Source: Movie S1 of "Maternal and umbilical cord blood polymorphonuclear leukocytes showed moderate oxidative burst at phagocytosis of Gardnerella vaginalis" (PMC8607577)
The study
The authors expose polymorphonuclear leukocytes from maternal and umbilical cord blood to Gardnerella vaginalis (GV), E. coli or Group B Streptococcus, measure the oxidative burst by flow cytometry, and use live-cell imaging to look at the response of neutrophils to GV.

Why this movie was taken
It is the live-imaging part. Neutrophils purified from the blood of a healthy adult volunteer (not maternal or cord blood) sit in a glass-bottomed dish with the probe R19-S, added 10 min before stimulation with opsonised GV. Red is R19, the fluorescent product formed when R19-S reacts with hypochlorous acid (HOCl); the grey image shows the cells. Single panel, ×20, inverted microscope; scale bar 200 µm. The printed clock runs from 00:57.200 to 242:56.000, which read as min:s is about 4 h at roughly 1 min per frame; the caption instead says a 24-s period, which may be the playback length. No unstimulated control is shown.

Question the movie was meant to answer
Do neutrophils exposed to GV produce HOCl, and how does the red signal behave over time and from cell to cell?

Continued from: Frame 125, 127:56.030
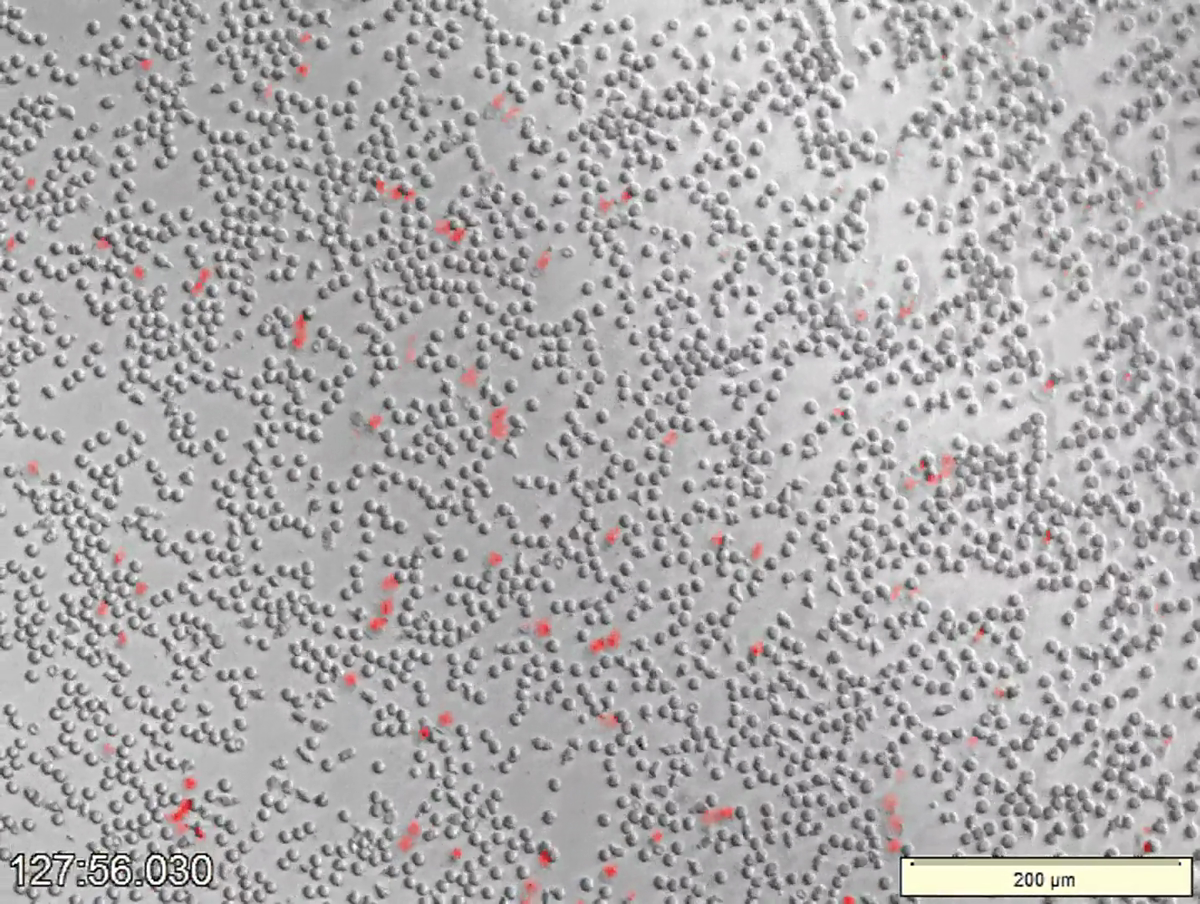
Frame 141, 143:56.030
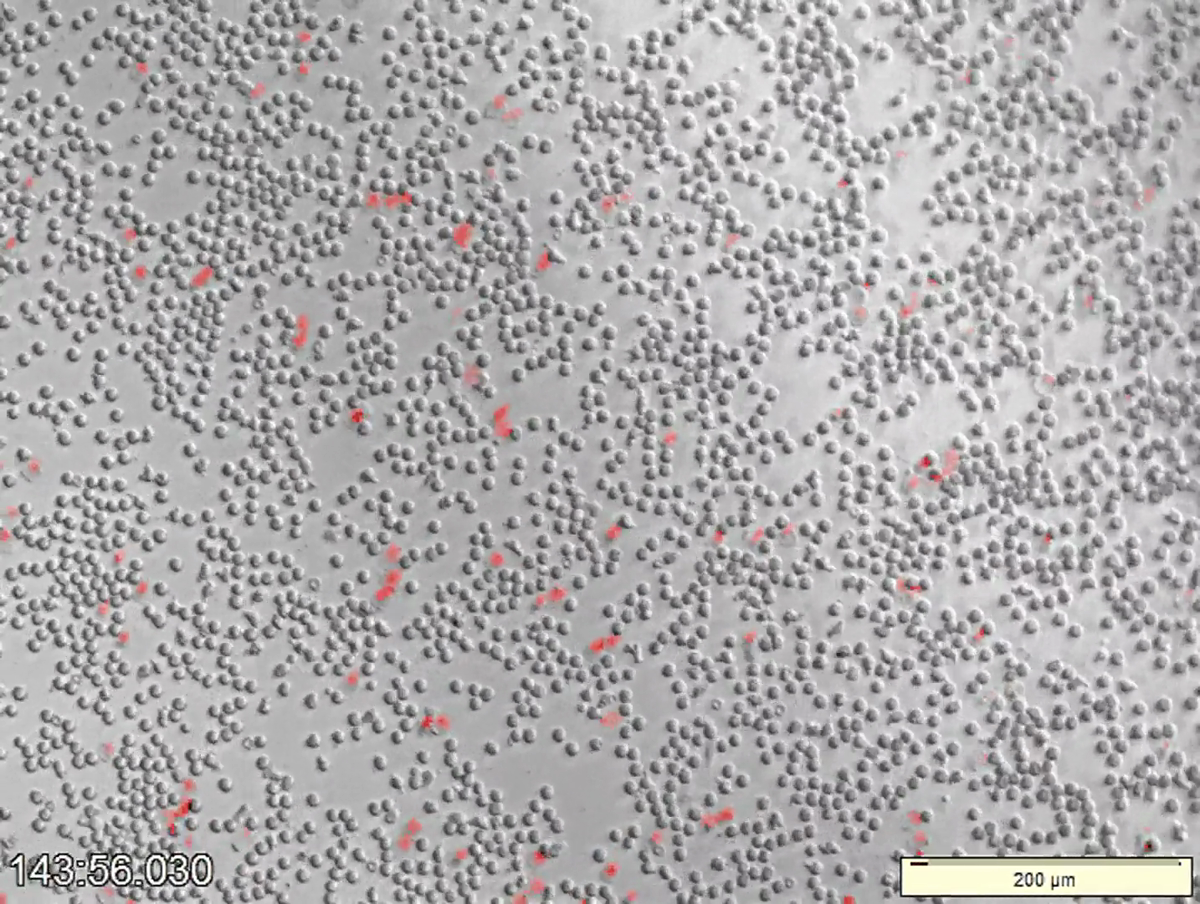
The dish has become quieter at about 144 minutes: neutrophils shift only about 2 µm per minute, most are round, and they pack into groups with wider gaps between, while R19 stays at about 90 spots. Rounding and packing suggest lost polarity and weakened grip on the glass, from ageing, bacterial products or culture conditions; the movie cannot say which.

The chain low on the right does not last: it dims and breaks up within about five minutes, leaving two fainter spots about 20 µm away, so it was probably a passing alignment rather than recruitment to a stable cue. The upper cells of the broken low-left line move roughly another 20 µm upward still joined, as a unit, which fits carriage together or crawling in contact. Nearby, a positive travels about 20 µm and elongates while others stay put.

Right of centre, a faint spot appears beside an existing positive by about 139 minutes and persists. It could be new HOCl product, a fragment, or a dim cell coming into focus. Beside the clearing, the patch brightens and dims in place, as focus or overlap would produce, and its crowded neighbours remain negative.

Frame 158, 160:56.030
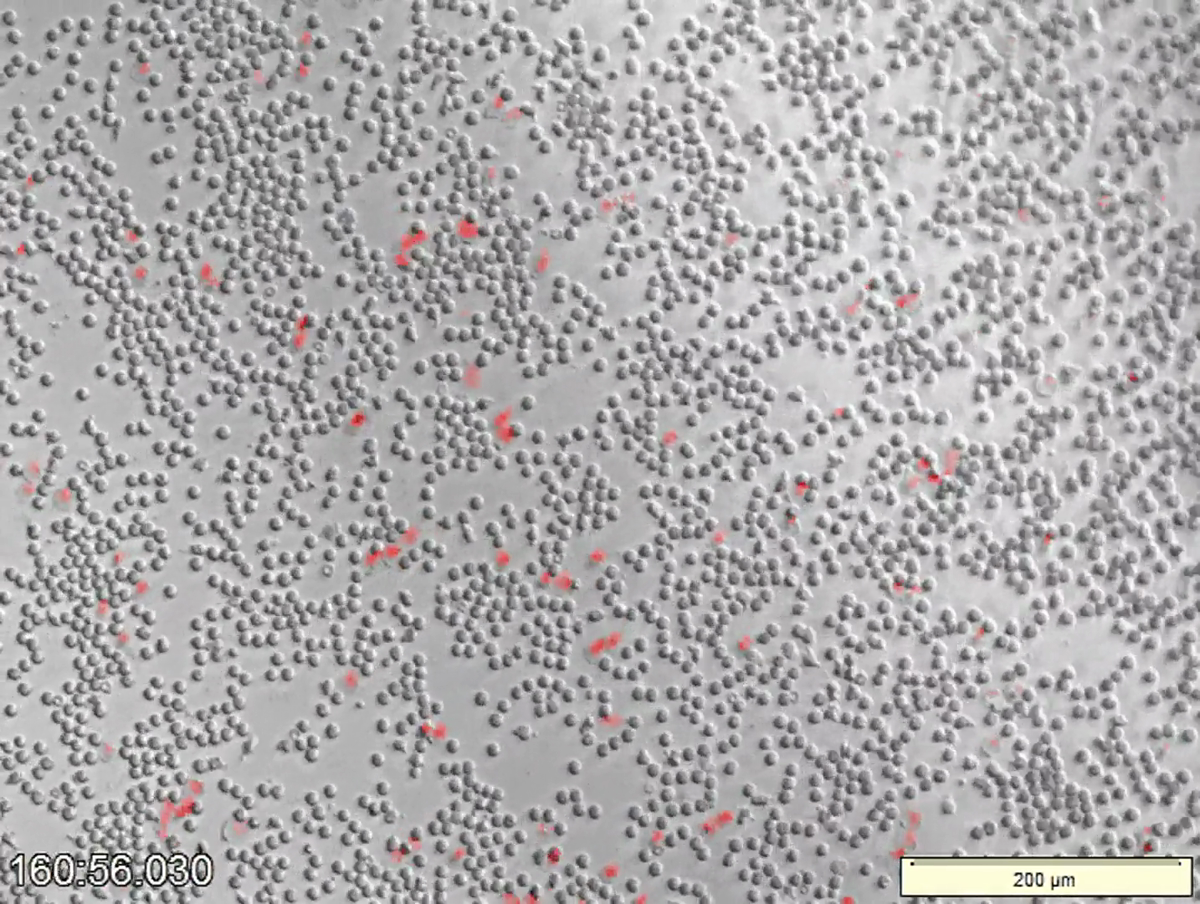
A dense group of neutrophils forms low on the right, again without detectable HOCl product, but it differs from the first swarm. Cells already crowded there draw together by about 152 minutes, tighten by 155–158, and remain packed at 161 with a slightly looser edge. They are round, show no elongated converging shapes, and the population moves only about 2 µm per minute, so passive packing or adhesion of weakly attached cells explains this group better than directed recruitment. Similar packed islands with gaps between them are forming elsewhere. None of the packed cells shows clear R19: crowding alone does not bring detectable HOCl.

R19 holds at about 90 spots. The longest traveller, on the left, moves about 45 µm up and to the right past stationary positives. In the upper centre, one chain moves roughly 40 µm, touches the neighbouring patch by about 155–158 minutes, then separates, another reversible contact. Left of the stationary patch, two positives shift about 20–30 µm together; one looks brighter, but focus could explain it. Farther up on the right, a faint positive turns bright by 150 minutes and is nearly lost by 158, probably through focus or movement rather than a brief burst.

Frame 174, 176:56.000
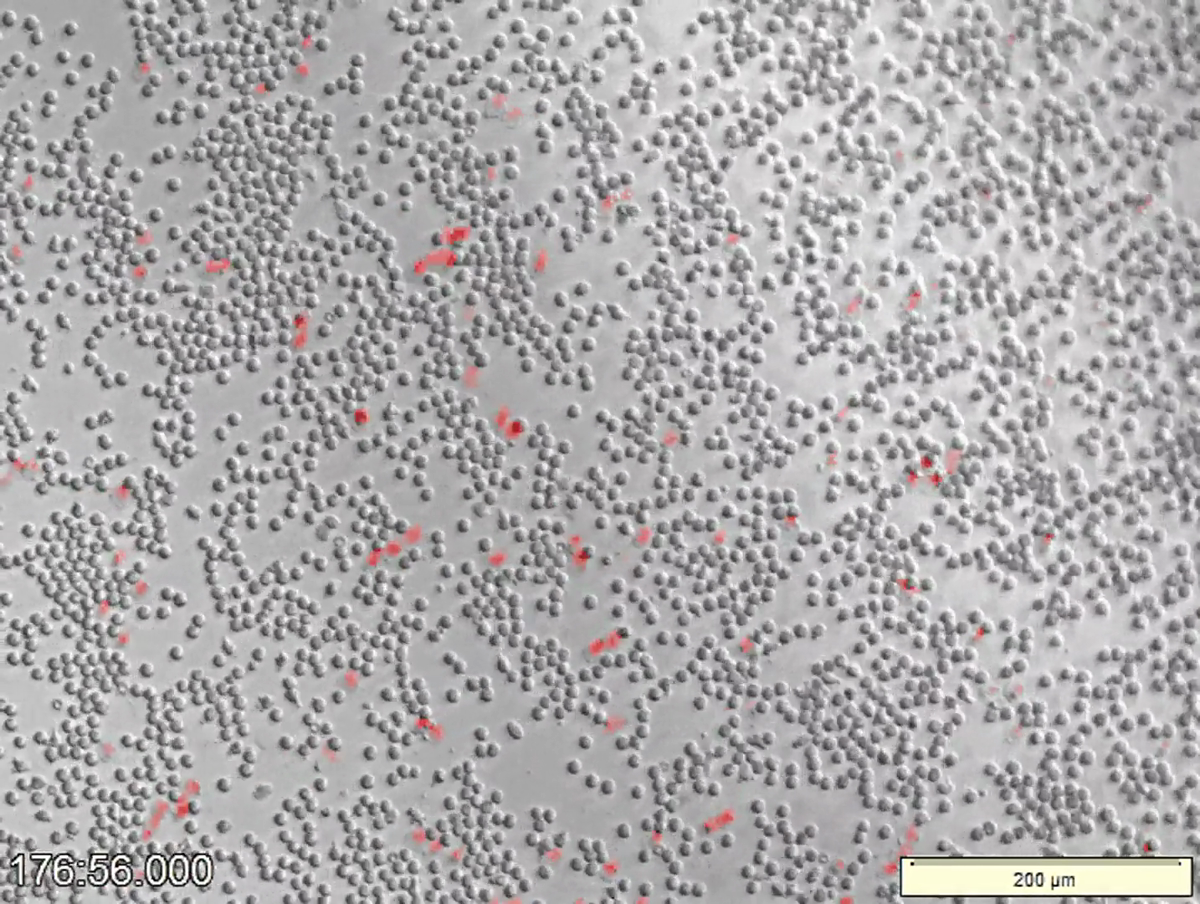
Neutrophils are still regrouping without HOCl production spreading: at about 177 minutes R19 spots remain near 90, and their summed signal is slightly below its level an hour earlier. With formation irreversible, a slow net decline points to leakage or bleaching outweighing whatever is still being made.

The packed group low on the right loosens but does not fully disperse, while cells between it and the field's centre draw into a broader crowd. Both remain essentially R19-negative. The cells are round and shift about 1.6 µm per minute, so weak adhesion is enough to explain the crowding.

A few R19 carriers still move. On the left, one travels about 35 µm to the right while nearby faint positives shift the opposite way; just below centre, another moves about 30 µm. Low on the left, a faint, diffuse body covers about 85 µm, outrunning every cell around it, as a loose remnant carried along would. The upper-centre chain meets its neighbouring patch again and stays close, whereas the joined cells low on the left separate, so their long contact was also reversible.

Left of the stationary patch, a spot brightens, then fades sharply by 177 minutes. Focus, movement or dye loss could explain this; falling HOCl production alone would not.

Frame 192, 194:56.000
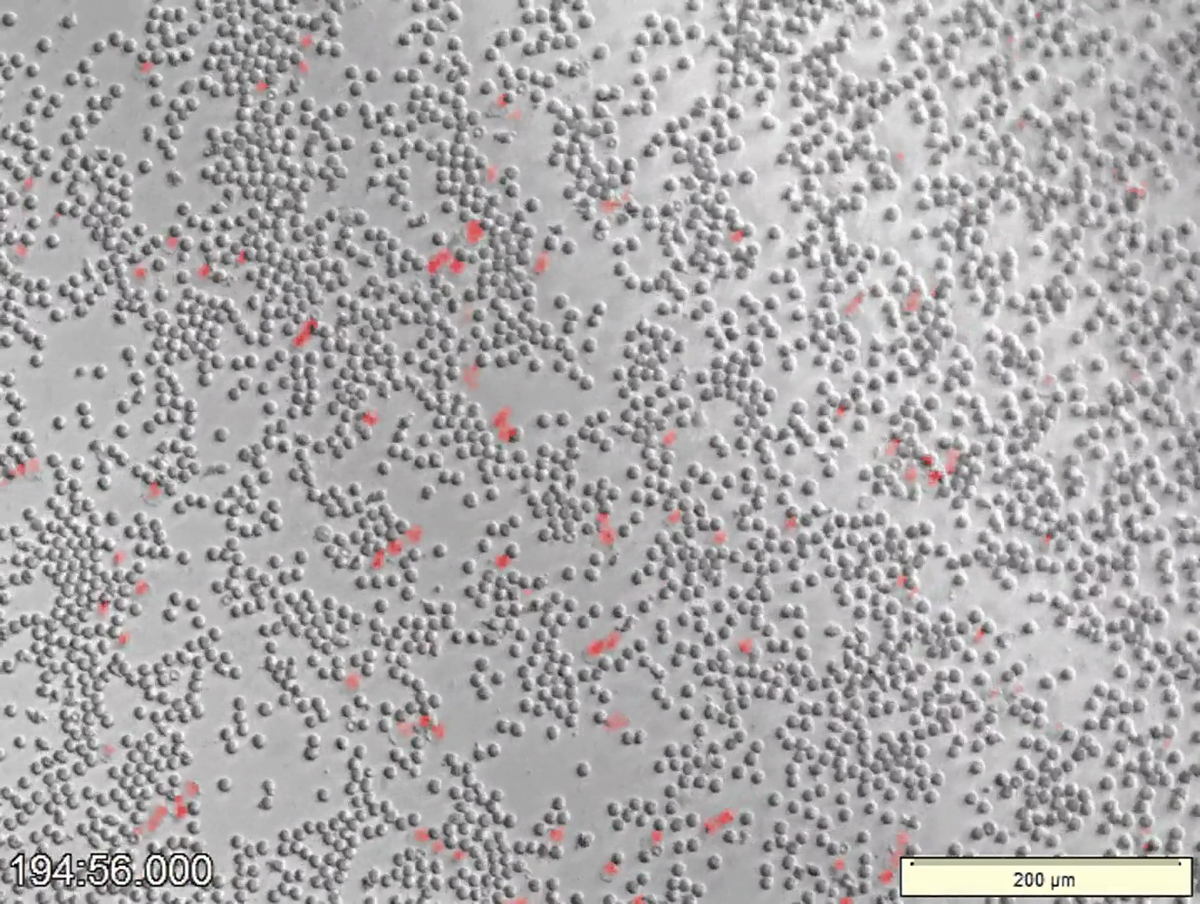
Individual R19-positive cells keep shifting at about 195 minutes, while HOCl product does not spread: about 90 spots persist. The clearest traveller is the spot left of the stationary patch that had faded by 177 minutes. It is bright again by 180–183 while moving steadily toward the patch, and by 195 it has covered roughly 40 µm and sits almost beside it. Its recovery makes lasting dye loss an unlikely cause of the earlier fade. Nearly all positives that move more than 10 µm in this interval go the same way, toward the right, and the negative crowd shifts slightly with them. Passive carriage therefore explains the approach at least as well as attraction to the patch.

A spot just above its starting point brightens in place by about 192 minutes. New HOCl product is possible, but it was already faintly positive and may have changed focus. Elsewhere, two joined positives on the left separate by about 20–30 µm, and two near the centre move a similar distance toward the upper right.

The broad crowd low on the right becomes looser and more even, and stays essentially R19-negative. Its round cells move only about 1.6 µm per minute.

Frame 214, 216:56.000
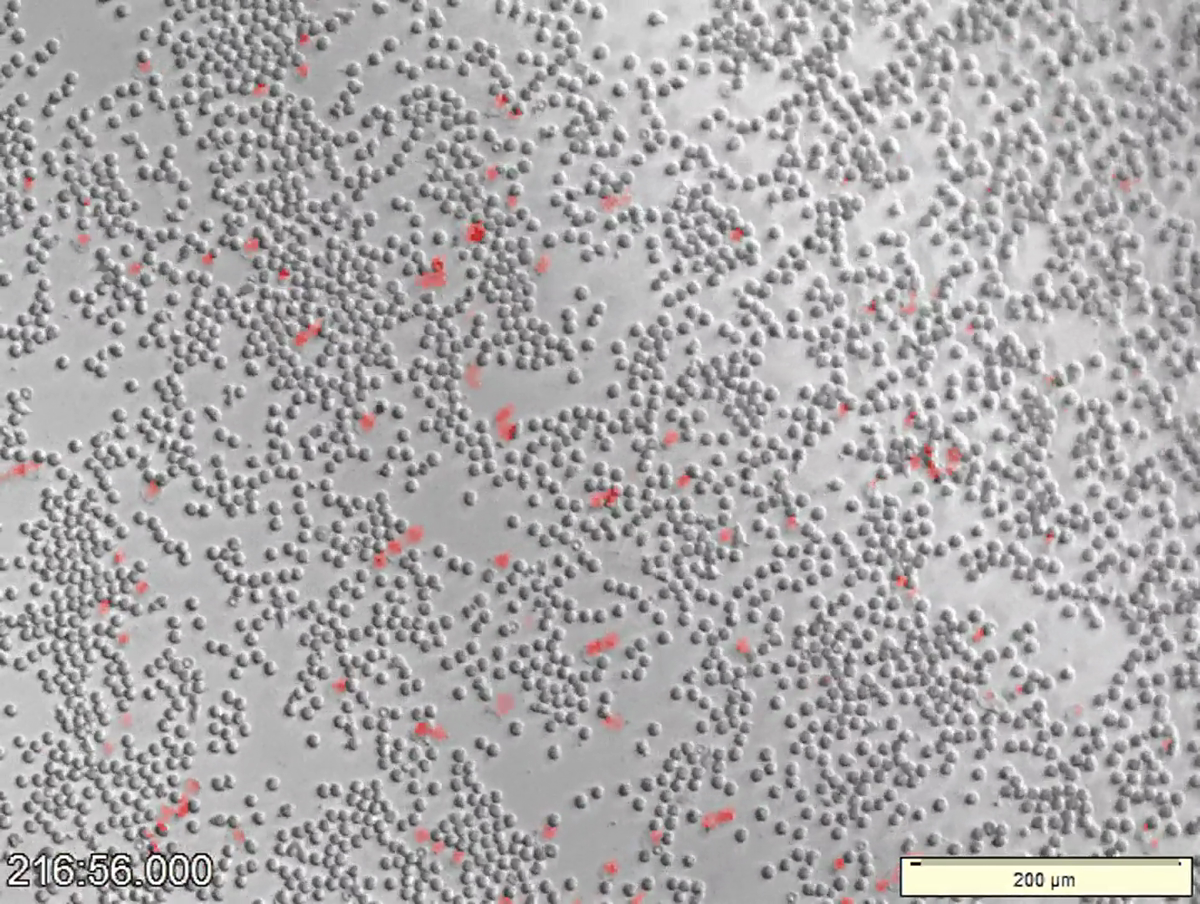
At about 217 minutes R19 product has not spread beyond some 95 spots, about 4% of cells; the summed signal has hardly changed since 75–90 minutes. A settling or engulfment lag no longer explains the silence of the rest, since opsonised bacteria are usually ingested far sooner in other work. Sparse bacterial contact, weak stimulation or limited probe sensitivity seem likelier, though none can be distinguished here.

The clearest traveller, on the upper left, moves steadily about 50 µm to the right, past a positive that barely shifts. Its immediate neighbours move about 30 µm the same way over that time, so much of the journey is shared with the crowd and does not show that the carrier is a living, crawling cell. Near the centre, a joined pair holds position until about 206 minutes, then moves roughly 25 µm upward. The upper-centre groups part by 199, almost touch at 213 and separate again, reinforcing weak, reversible contact.

A diffuse faint spot left of the lower centre appears by about 210 and could be new product or a dim cell arriving. The low-right crowd tightens again while remaining essentially R19-negative.

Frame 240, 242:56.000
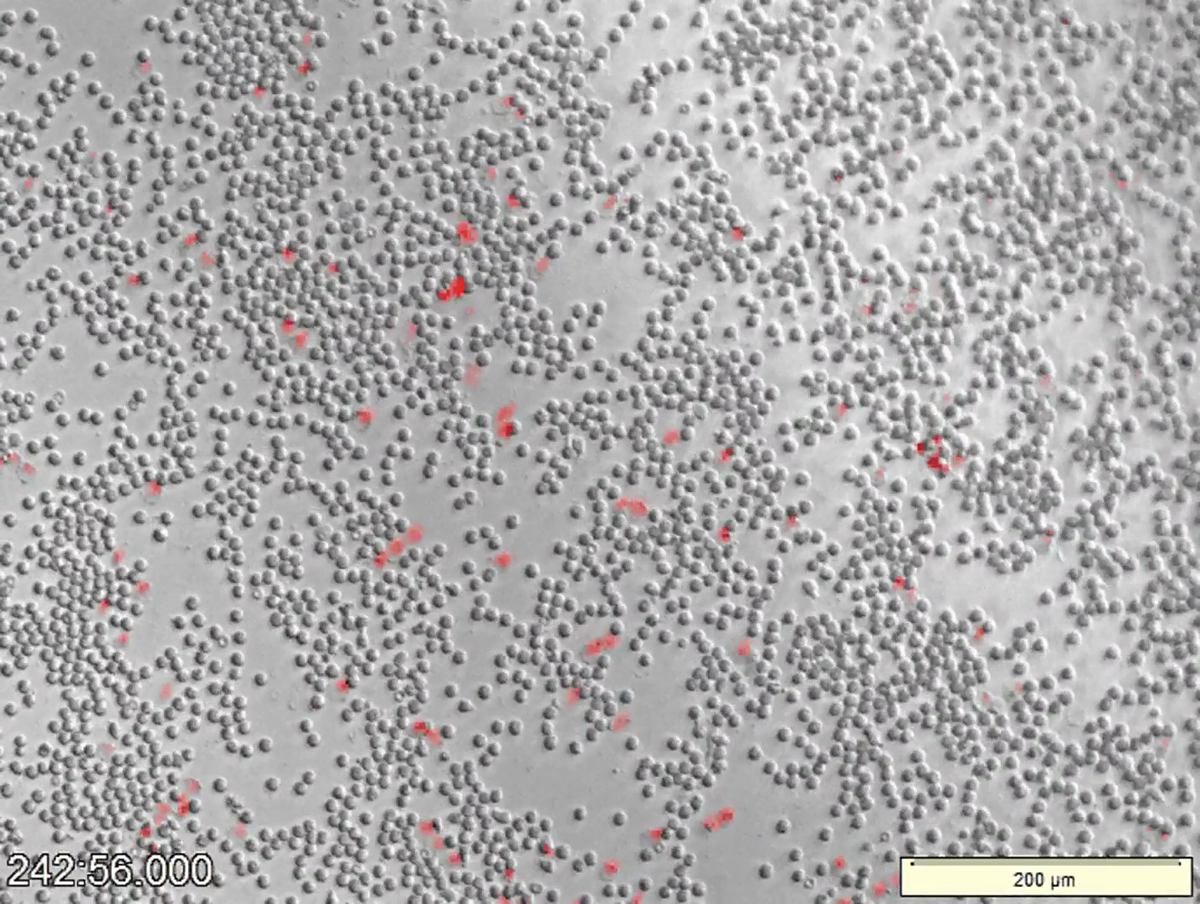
After about four hours, detectable HOCl product is confined to about 90 R19 spots among some 2,450 neutrophils, about 4%. The negative cells are round, packed into islands with gaps between, and move about 1.4 µm per minute, under a fifth of their early pace, so the population has all but stopped migrating.

The diffuse spot I noted by 210 minutes is a travelling carrier: it moves roughly 40 µm in nine minutes, then stops beside other neutrophils by about 230, so new product is a less likely explanation for its appearance. The longest traveller, on the upper left, covers about 70 µm to the right, and another right of centre about 30 µm, slowing after 234. With most cells rounded and most travellers sharing a heading, carriage is likelier than crawling. The patch beside the right-hand clearing draws together by 243 without a gain in its total signal, so it looks brighter because existing dye is concentrated.

The positive minority shows strong cell-to-cell heterogeneity. New positives were mostly flat, pale, immobile cells, which suggests damage or death more than active bacterial killing. Without a control or a viability marker, the movie cannot show that *Gardnerella* caused, failed to cause or suppressed HOCl production.

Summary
Neutrophils make HOCl when NADPH oxidase supplies superoxide, which becomes hydrogen peroxide, and myeloperoxidase uses that peroxide with chloride. R19 records accumulated product. At 00:57 about 40 R19 spots lie among some 2,300 neutrophils. Spots rise steadily to about 70 by 36:32 and 90 by 72:52, while their summed signal grows more than threefold; both then stay nearly level to 242:56. No wave of product spreads, and about 96% of cells stay negative. New positives arise mostly where a cell has turned flat, pale and immobile: R19 appears there about 3–27 minutes later and brightens in place. Neutrophils around one pale, swollen cell swarm from about 37:30 and disperse by 57:49 without R19. Meanwhile the population slows, from about 8 µm per minute to 4 by 65–73 minutes and 1.4 at the end, rounds up and packs into islands. Most R19 carriers barely move; later travellers tend to share a heading, so many are probably carried rather than crawling.

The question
The movie answers partly. Some cells make R19 product: a minority that grows from under 2% to about 4% over the first 70–75 minutes, cell by cell, then stops growing. Fixed sites brighten together with the rising count, so the rise is not just focus, overlap or arriving carriers, although these explain many single-cell flickers. The plateau could mean that production ended, the probe was used up, or loss balanced gain. The cells involved look damaged or dying rather than motile and phagocytic. In another study, unstimulated human neutrophils showed a similar 2–4% of dead or NET-releasing cells over three hours [PMC5423591]. With positives present at the start, bacteria unresolved and no unstimulated control, the movie cannot establish whether *Gardnerella* caused the product, or that it elicits a weak response.

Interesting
1. Cells turn flat and pale before they turn R19-positive (clearest at about 13–30, 38–45 and 56–65 minutes). The order is clear in several cells; that they are dying, for instance by NETosis, which also begins with flattening [PMC10418979], is a guess, and a spread monocyte is another possibility. Add a membrane-impermeant DNA dye and a myeloperoxidase inhibitor, with and without bacteria.

2. A swarm forms on a pale, swollen cell and dissolves without R19 (31–58 minutes). Recruitment may be triggered by a dying neutrophil and separable from HOCl production. The location and order are clear, chemical signalling is a guess. Block leukotriene B4 receptors, label bacteria and mark dead cells.

3. Motility fades steadily as cells round up and pack (from about 50 minutes to 242:56). The slowing is measured, its cause is not: bacterial products, ageing, death or culture conditions could each contribute. Compare unstimulated and killed-bacteria dishes with annexin V and temperature control.

